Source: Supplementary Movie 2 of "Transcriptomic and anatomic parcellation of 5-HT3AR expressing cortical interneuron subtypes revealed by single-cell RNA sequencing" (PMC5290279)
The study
The authors use single-cell RNA sequencing, immunostaining, grafts and live imaging in mice to ask what types of Htr3a-GFP+ cortical interneurons (INs) exist during development, and where they come from.

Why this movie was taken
It films cells from one of two compared embryonic sources, the caudal ganglionic eminence (CGE); a companion movie shows grafts from the pallial-subpallial boundary (PSB). CGE tissue from Htr3a-GFP embryos was grafted into the PSB region of a wild-type cortical slice of the same age (E14 in the caption, E14.5 on the frames), then imaged after two days in vitro (DIV 2). Only grafted cells carry GFP (shown white on black); the host tissue is unlabelled. Single panel; "IZ" marks the intermediate zone; the dashed line at lower right is not explained. Confocal, 20x; stacks 50 µm thick (3 µm steps) every 10 min; printed clock 0 to 8 h, 49 frames. The first 60 min of recording were excluded from analysis. Scale bar 50 µm.

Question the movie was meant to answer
How do CGE-derived Htr3a-GFP+ INs behave in the intermediate zone over 8 h, including the speed and directional persistence of any movement, for comparison with PSB-derived cells?

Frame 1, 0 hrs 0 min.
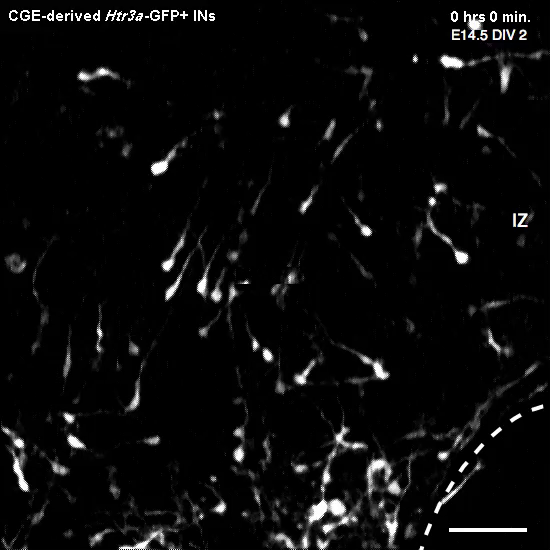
These are young inhibitory neurons born in the caudal ganglionic eminence and caught two days after grafting, as they disperse through host cortex. Only donor cells carry Htr3a-GFP, so the progenitors, radial glia and axons they travel among are present but unseen. In other work, migrating interneurons advance in two steps: a leading process explores and branches in response to guidance cues, then the centrosome and a swelling move into it and microtubule and actomyosin forces pull the nucleus forward. Speed therefore comes in jumps, and direction depends on which branch is kept. The movie will test how fast and how consistently these cells travel through the intermediate zone.

At the start, most of the dispersed cells already look polarised for migration: a compact soma carries one main process, often tens of micrometres long. Many of these point the same way, away from the dense tangle of GFP+ cells and neurites that is probably at or near the graft, which suggests a shared outward heading. Others are tilted differently, and some have forked or several processes, as if sampling alternative routes. A still frame cannot prove that these are leading rather than trailing processes; movement of the somata along them would.

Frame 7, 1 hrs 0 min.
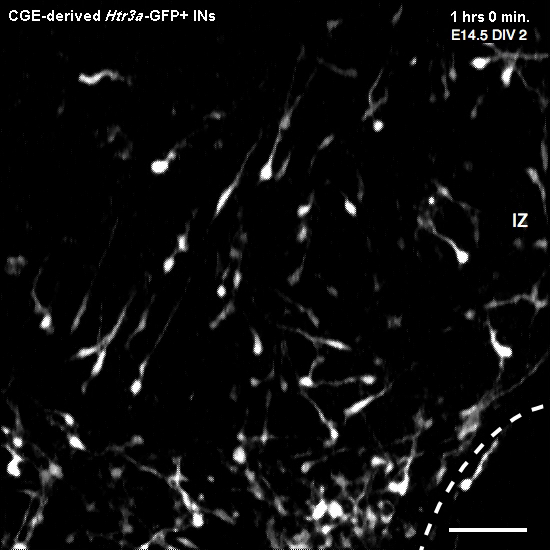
The processes noted earlier prove to be leading processes: several interneurons now translocate their somata along them, away from the dense GFP+ region. Two neighbours in the central group travel in near-parallel, covering roughly 70-85 µm in the hour. Their shared course suggests a common cue or substrate, such as unseen host fibres, though that is a guess.

Movement is uneven. Two other cells hold still for about 40 minutes, then advance some 12-15 µm within one 10-minute step, as expected if the nucleus is pulled forward after the process has been prepared. Others keep their somata parked; one beside the IZ label still remodels its distal process, so it is exploring without advancing.

One correction: some apparent forks are overlapping cells. The V-shaped pair at mid-slice separates into two somata with their own processes. Nearer the graft, a branched figure resolves into two diverging profiles, probably two neurons taking different routes.

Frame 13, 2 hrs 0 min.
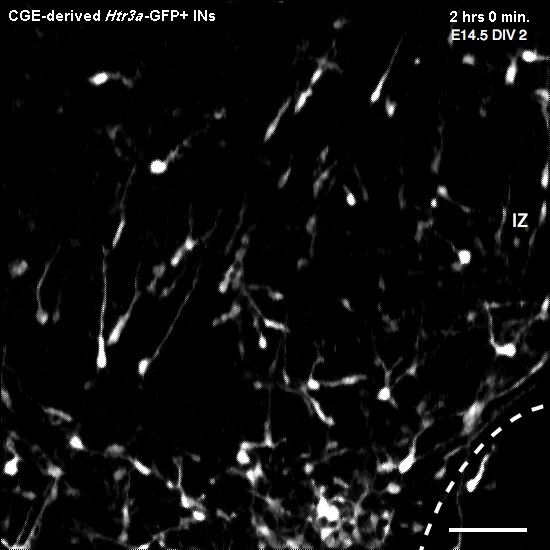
The interneurons keep alternating between extending a process and translocating the soma, each on its own schedule. The two parallel travellers advance another 50-60 µm on the same heading, but out of phase: the rear cell draws level by about 1 h 40 min, then the front one jumps some 20 µm in the last step. They share a route but not a motor rhythm, which argues against passive tissue drift.

In a Y-shaped overlap on the side of the slice away from the IZ label, one soma barely moves while its process lengthens to about 75 µm, as though preparing its next advance; its partner slides off along a separate process.

Not every cell follows the common heading. One of the former V-shaped pair travels about 40 µm nearly crosswise along its curved process, some 16 µm of it in the last step. Its former partner holds still until 1 h 50 min, then jumps about 10 µm. Beside the IZ label, a parked cell rounds up and its branched process fades, probably through retraction, although part may have left the stack.

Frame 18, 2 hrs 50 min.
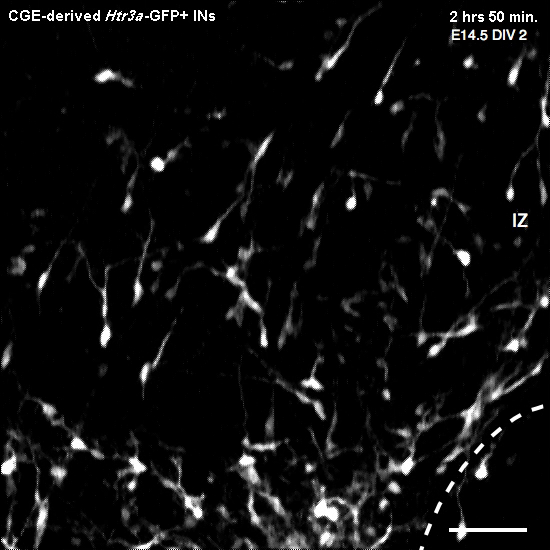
The interneurons can reverse as well as advance. The rear one of the two parallel travellers stops at 2 h and grows a thin process from its rear by 2 h 20 min; its outward process shortens and is lost from view by 2 h 40 min, and its soma has backed about 13 µm toward the graft by 2 h 50 min. In other work, a new branch from the soma region can take over as leading process while the old one retracts, reversing polarity (PMC10695954). Shared guidance did not hold this cell to its heading, while its fellow traveller goes on outward, more slowly.

Elsewhere, steering is by branch choice. A neuron between the graft and the IZ label holds its soma still for 10 minutes while a swelling sits in one arm of its forked process, then shifts about 18 µm to the swelling's position in one step. It advances to about 40 µm in total, and the other arm is lost from view. This fits nuclear translocation into a cytoplasmic swelling, although the swelling could be a neighbour.

At mid-slice, a soma advances about 12 µm, then stalls while its straight process appears to fork. Its neighbour stays put as its long process shortens from roughly 70 to 45 µm and a thin one emerges at the rear.

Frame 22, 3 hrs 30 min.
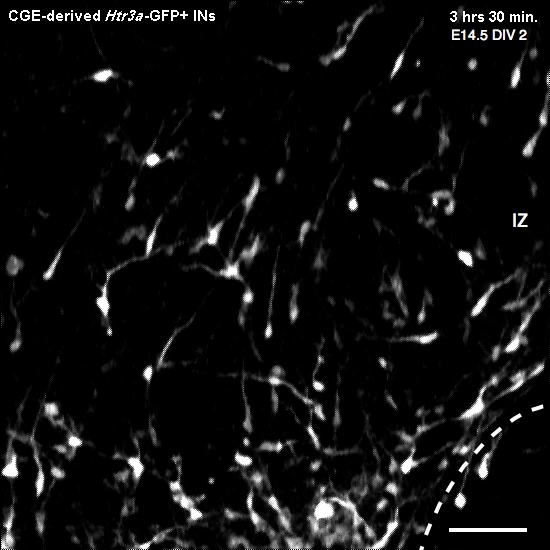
The interneurons show the two-step motor most clearly here. At the far side from the graft, a round soma barely moves for 30 minutes; by 3 h 20 min a swelling has formed in its process about 25 µm ahead, joined by a barely visible neck, and ten minutes later the soma has jumped about 23 µm into that position. In other work on interneurons from another eminence, a swelling likewise lasts about 11 minutes before the nucleus moves and pauses average about 31 minutes (PMC7642122).

A neuron away from the IZ label steers first: it loses one arm of its fork by about 3 h 10 min while its soma stays parked, then the soma stretches and advances about 20 µm into the kept arm, leaving a short trailing process.

The reversed traveller confirms its new polarity, moving about another 30 µm toward the graft behind its new process. Below the IZ label, two overlapping cells separate in nearly opposite directions, probably passing each other along their own processes. A single shared cue cannot explain every heading. The stalled mid-slice cell has still not moved, although its rear process may have reached about 45 µm.

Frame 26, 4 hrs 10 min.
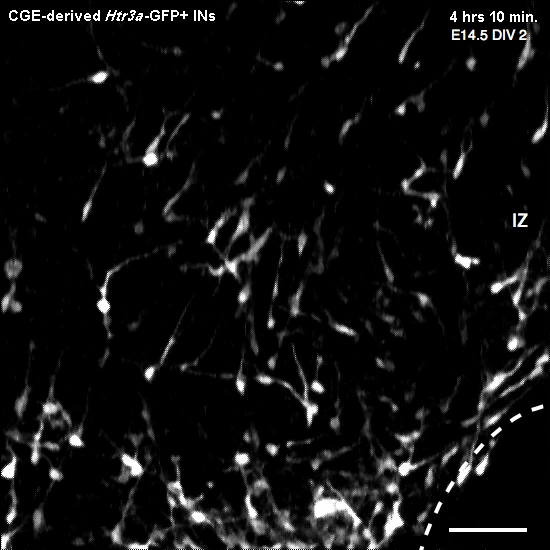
The interneurons can sustain travel as well as jump, and a crosswise course can be just as persistent. A neuron in the IZ, lying across the common heading, barely moves for the first 10 minutes, then translocates along its leading process by about 13, 17 and 21 µm in successive steps, over 50 µm in total. Its process seems to fork before the soma veers slightly, as if it were following one branch. Toward the opposite side of the slice, another cell covers about 45 µm in fairly even advances on the common heading. At this sampling, several short nuclear pulls could merge into apparently smooth motion.

A neuron beyond the dashed line moves its soma about 17 µm up to it, behind a process already lying across, so the line does not stop these cells extending processes. Inside it, a neighbour advances roughly 20 µm along the line.

The stalled mid-slice neuron still has not moved, although its long processes persist: being polarised is evidently not sufficient for translocation.

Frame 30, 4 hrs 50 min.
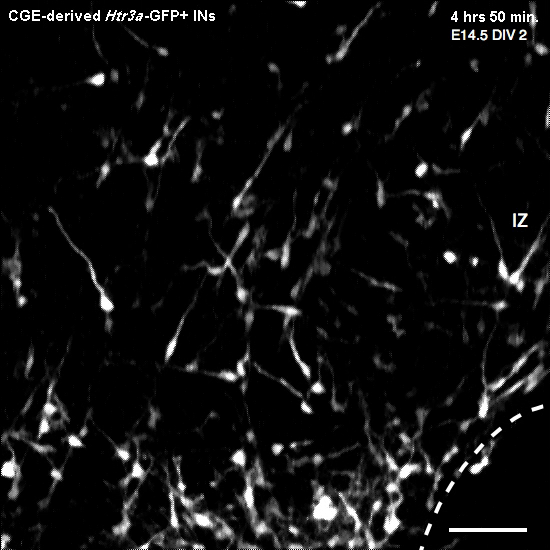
A parked neuron here swaps its leading process without moving its soma. It is the mid-slice cell that moved into the kept arm of its fork by 3 h 30 min and has sat still since, with a long process curving to one side. A second arm is clear by 4 h 30 min, and ten minutes later the first is lost from view, leaving a straight process of about 70 µm on a new heading. Choosing a branch, even moving into it, therefore did not commit this cell to a route; it was re-steering, probably stabilising microtubules in one arm while retracting the other.

Its long-stalled neighbour finally goes. After more than two hours almost in place, it advances about 17 µm in the last step along the straight process it had kept all along, on the common heading. Its stall was a pause, not an arrest.

Beyond the dashed line, the neuron that had reached it now appears to carry its whole soma across, advancing about 45 µm in unequal steps; it overlaps a neighbour briefly at 4 h 20 min. The line is thus probably no barrier to cell bodies.

Below the IZ label, a compact cell loses its visible processes, and a small round body pinches off the end of its last short protrusion. This looks more like fragmentation than two neighbours separating.

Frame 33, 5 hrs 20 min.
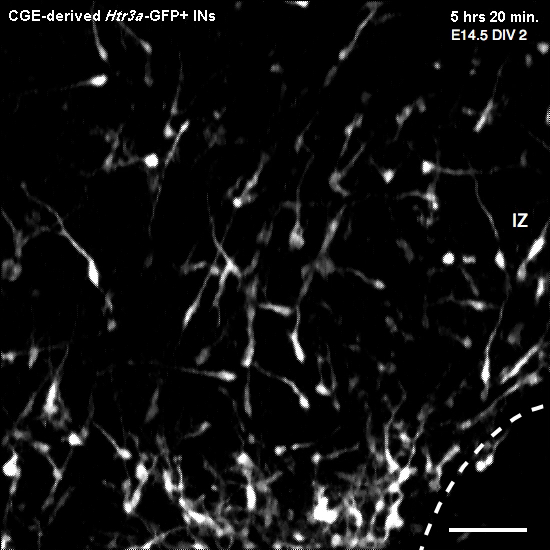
The re-steered neuron at mid-slice now uses its new route, as expected if process choice comes before nuclear movement. Its soma had been parked for about 90 minutes after its last advance; it holds until 5 h, stretches by 5 h 10 min, then ends about 21 µm along the straight process, leaving a beaded trailing process. Ahead, its leading process reaches roughly 20 µm further and may fork, though a neighbour's process could be crossing it. The long-stalled neighbour keeps going too, some 25 µm on the common heading.

Elsewhere, the neuron that probably crossed the dashed line keeps heading outward, making most of its 23 µm in the last step. Near the IZ label, one of two touching somata leaves along its own process, about 25 µm by 5 h, while its partner extends a thin process of up to 60 µm without advancing.

The two process-free bodies below the label stay apart until 5 h 10 min; then the smaller one stretches back toward the larger. They may still be joined by a thread too thin to see, so the smaller one could be a bead of retracting process as well as a fragment of a dying cell.

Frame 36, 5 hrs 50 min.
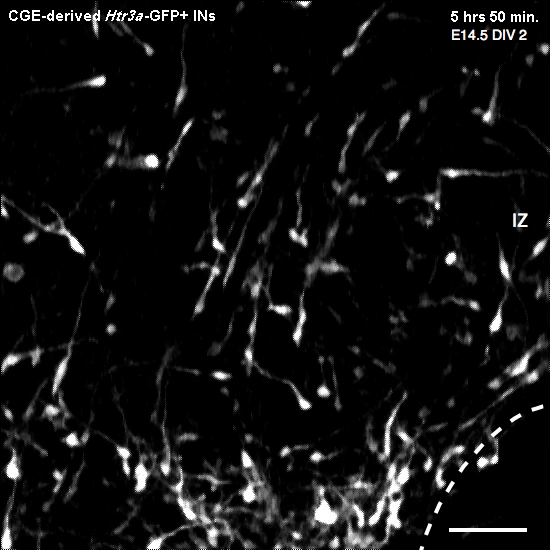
The interneurons show particularly clear wait-and-jump movement, with each nucleus following its own process. Three widely separated cells keep their somata nearly still or creeping for 20 minutes, then advance about 13-22 µm in the final 10-minute step. Because they go in different directions (one on the common heading, one crosswise near the IZ label, one veering at mid-slice), these are nuclear pulls rather than tissue drift. The crosswise cell appears to prepare for 20 minutes with a bright swelling about 17 µm ahead, where its soma then arrives. Below the label, probably the line-crossing neuron does the reverse, jumping about 20 µm first and then slowing, for about 33 µm in all.

At the graft edge, a neuron is still preparing: its leading process seems to lengthen from about 30 to 65 µm while its soma hardly moves, though a dim neighbour overlaps the tip. Beside the IZ label, a long process is lost from view by 5 h 40 min and its soma shifts slightly the other way, perhaps an early re-steering.

The smaller process-free body closes up on its larger neighbour by 5 h 30 min, dims there and is gone by 5 h 50 min. It may have been drawn back in or engulfed, or have broken down, rather than simply drifted away.

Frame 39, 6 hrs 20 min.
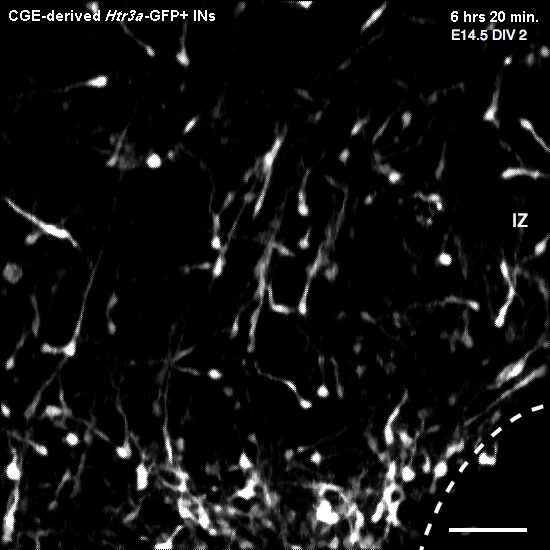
The interneurons keep up saltatory travel, each running its own nuclear cycle. A crosswise neuron near the IZ label moves about 22 and then 13 µm in its first two steps before slowing, holding to its straight process and trailing the sharp bend it had shown. A mid-slice cell jumps about 20 µm at once and then stops, while another waits until 6 h and then advances about 20 µm; two well-separated cells hold back until the last step, then jump about 14 and 20 µm. Such offsets suggest intrinsic timing of nuclear pulling rather than a shared trigger.

In the central group, two neighbours share a heading but not a rhythm: one moves steadily, roughly 40 µm or more, while the other pauses for 10 minutes and then covers about 32 µm. The U-shaped profile beside them is probably two touching neurons, since the jumping cell stopped against its neighbour's soma.

Several compact cells remain parked, so motile and resting states coexist in the same tissue.

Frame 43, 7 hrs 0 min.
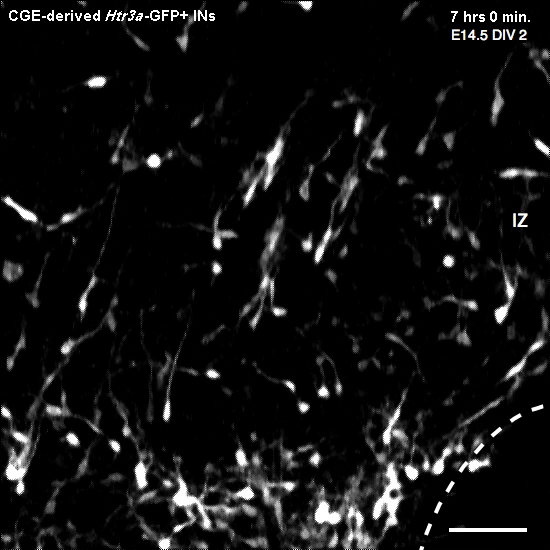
The interneurons keep cycling between nuclear pulls and pauses, and one neuron now shows a whole cycle. The cell that sat at the corner of a branched profile, on the graft-distant side of the slice, jumps about 16 µm by 6 h 30 min, barely moves for 20 minutes, then advances another 13 µm along the same process. It probably needs the pause to reposition its centrosome and swelling before the next pull. Its departure shows that the profile was two touching neurons; the one left behind now appears to send its own process elsewhere.

The U-shaped pair likewise separates: one soma travels about 35 µm on the common heading while its partner stays, supporting the earlier two-cell reading.

At the graft edge, a neuron pulls free of the tangle, covering roughly 27 µm behind a process of about 80 µm, so recruitment into the migrating population continues. Near the IZ label, the cell whose outward process was lost at 5 h 40 min now moves partly back toward the graft, about 14 µm and nearly all in one step by 6 h 40 min. Its earlier small shift was therefore the start of a reversal.

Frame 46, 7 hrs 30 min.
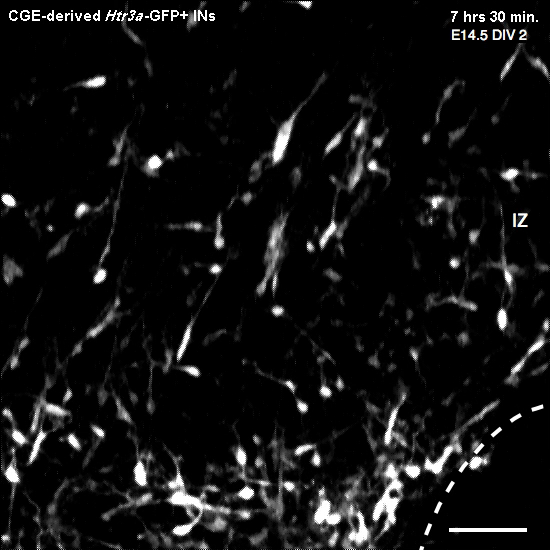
The interneurons show how speed depends on the nuclear cycle: the soma stretches as it is pulled and becomes compact again as it pauses. The neuron that recently left the graft edge now accelerates, covering about 10, 19 and 16 µm in successive steps, some 45 µm in all, drawn into a spindle behind its straight process. That shape fits a nucleus and soma deformed by pulling, with actomyosin probably pushing from behind.

It passes a neighbour's crosswise process without deflecting. That neighbour waits 10 minutes, elongates, then resumes a compact shape about 13 µm along its own process. Paths can thus cross at nearly right angles without either cell adopting the other's heading.

Other cycles are offset. One neuron on the graft-distant side takes two steps of about 10 µm, then rounds and stops; another holds for 10 minutes before advancing roughly 25 µm along a bent process. Pausing cells and travelling cells remain close neighbours, so local tissue alone is unlikely to set the timing.

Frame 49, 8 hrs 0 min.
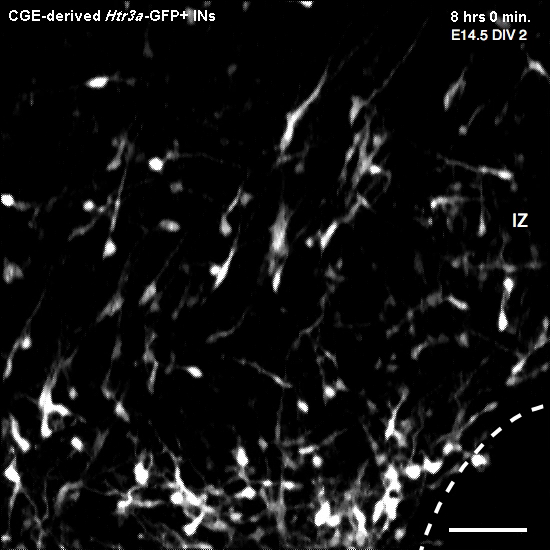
The interneurons end the movie still mixing sustained travel, single nuclear pulls and re-steering. The former graft-edge neuron keeps its heading, moving about 50 µm in three uneven steps, or some 95 µm over the past hour. It reaches a parked soma without turning, so contact has not stopped it. A graft-distant neighbour shows one whole pull: its round soma stretches, advances about 19 µm over 20 minutes, then rounds and halts.

Beside the IZ label, the neuron that had travelled crosswise until about 6 h 20 min, and then parked, appears to reverse polarity: its former leading process is lost, and by 7 h 50 min a long process with a swelling leads back the way it came, though the far part may be a neighbour's. Its soma has barely begun to follow. A parked neuron farther from the graft also seems to swap sides.

Below the label, the round process-free soma shrinks abruptly by 7 h 40 min to a faint speck. After its loss of processes this probably means it died, although sinking out of the stack could look similar.

Over 8 h, many cells shared an outward heading, but individual persistence ranged from long runs to clear reversals. Cell-by-cell tracking, with pauses included, is needed for comparison with PSB-derived cells.

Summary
Young CGE-derived interneurons disperse through host intermediate zone by extending a leading process and then pulling the nucleus along it. At the start, many already pointed away from the dense GFP+ region, and by 1 h their somata were advancing along those processes. Two neighbours kept one heading over 2 h at about 60-70 µm/h, but out of phase. Then they diverged: the rear one grew a process from its back end by 2 h 20 min, lost its outward one, and travelled about 65 µm back toward the graft by 4 h. At 3 h 20 min one cell showed the two-step motor plainly, with a swelling about 25 µm ahead that its soma jumped into ten minutes later. A neuron lost one arm of its fork, moved into the other by 3 h 30 min, then parked, replaced that process by 4 h 40 min and used the new route by 5 h 20 min. A neuron leaving the graft edge covered roughly 95 µm in the last hour. Swelling-first movement is also described in other interneurons (PMC7642122); the motors themselves were not imaged here.

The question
The movie answers this partly. Many interneurons migrate actively, mostly outward: in a rough automated tracking, about four-fifths of the hour-long runs had an outward component, although crowding causes identity swaps. Sustained runs reach about 55-95 µm/h, while many cells barely move. Runs can be straight whatever their heading: one cell went about 130 µm crosswise between 2 h 30 min and 4 h 50 min, though it overlapped another near 3 h 10 min. Persistence is lost in discrete events: the reversal after 2 h 20 min, the process swap at 4 h 40 min, a smaller reversal beside the IZ label between 5 h 40 min and 6 h 40 min, and an apparent one at 7 h 50 min. The speeds come from selected, conspicuous cells and projected paths, so they are not a population mean. A comparison with PSB-derived cells needs curated tracks from both movies.

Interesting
First, reversal is carried out by replacing the leading process, with the soma following later. I am confident of the case at 2 h 20 min, less so of the one at 7 h 50 min. Other work links such reversals to branches formed at the soma or swelling that capture the centrosome (PMC10695954); a centrosome reporter would test this here.

Second, neighbours share headings but jump out of phase, and cells cross paths without turning. This suggests shared guidance with cell-intrinsic timing. Confidence is moderate; cross-correlating tracked jumps, with calcium imaging, would test it.

Third, parked cells have different fates. One mid-slice cell stayed almost in place from 2 h to 4 h 40 min and then travelled on, whereas one below the IZ label lost its processes, rounded up and shrank to a speck by 7 h 40 min. The second probably died, but may have left the stack. A death marker, with deeper stacks, would separate pausing from dying cells before pauses are scored.

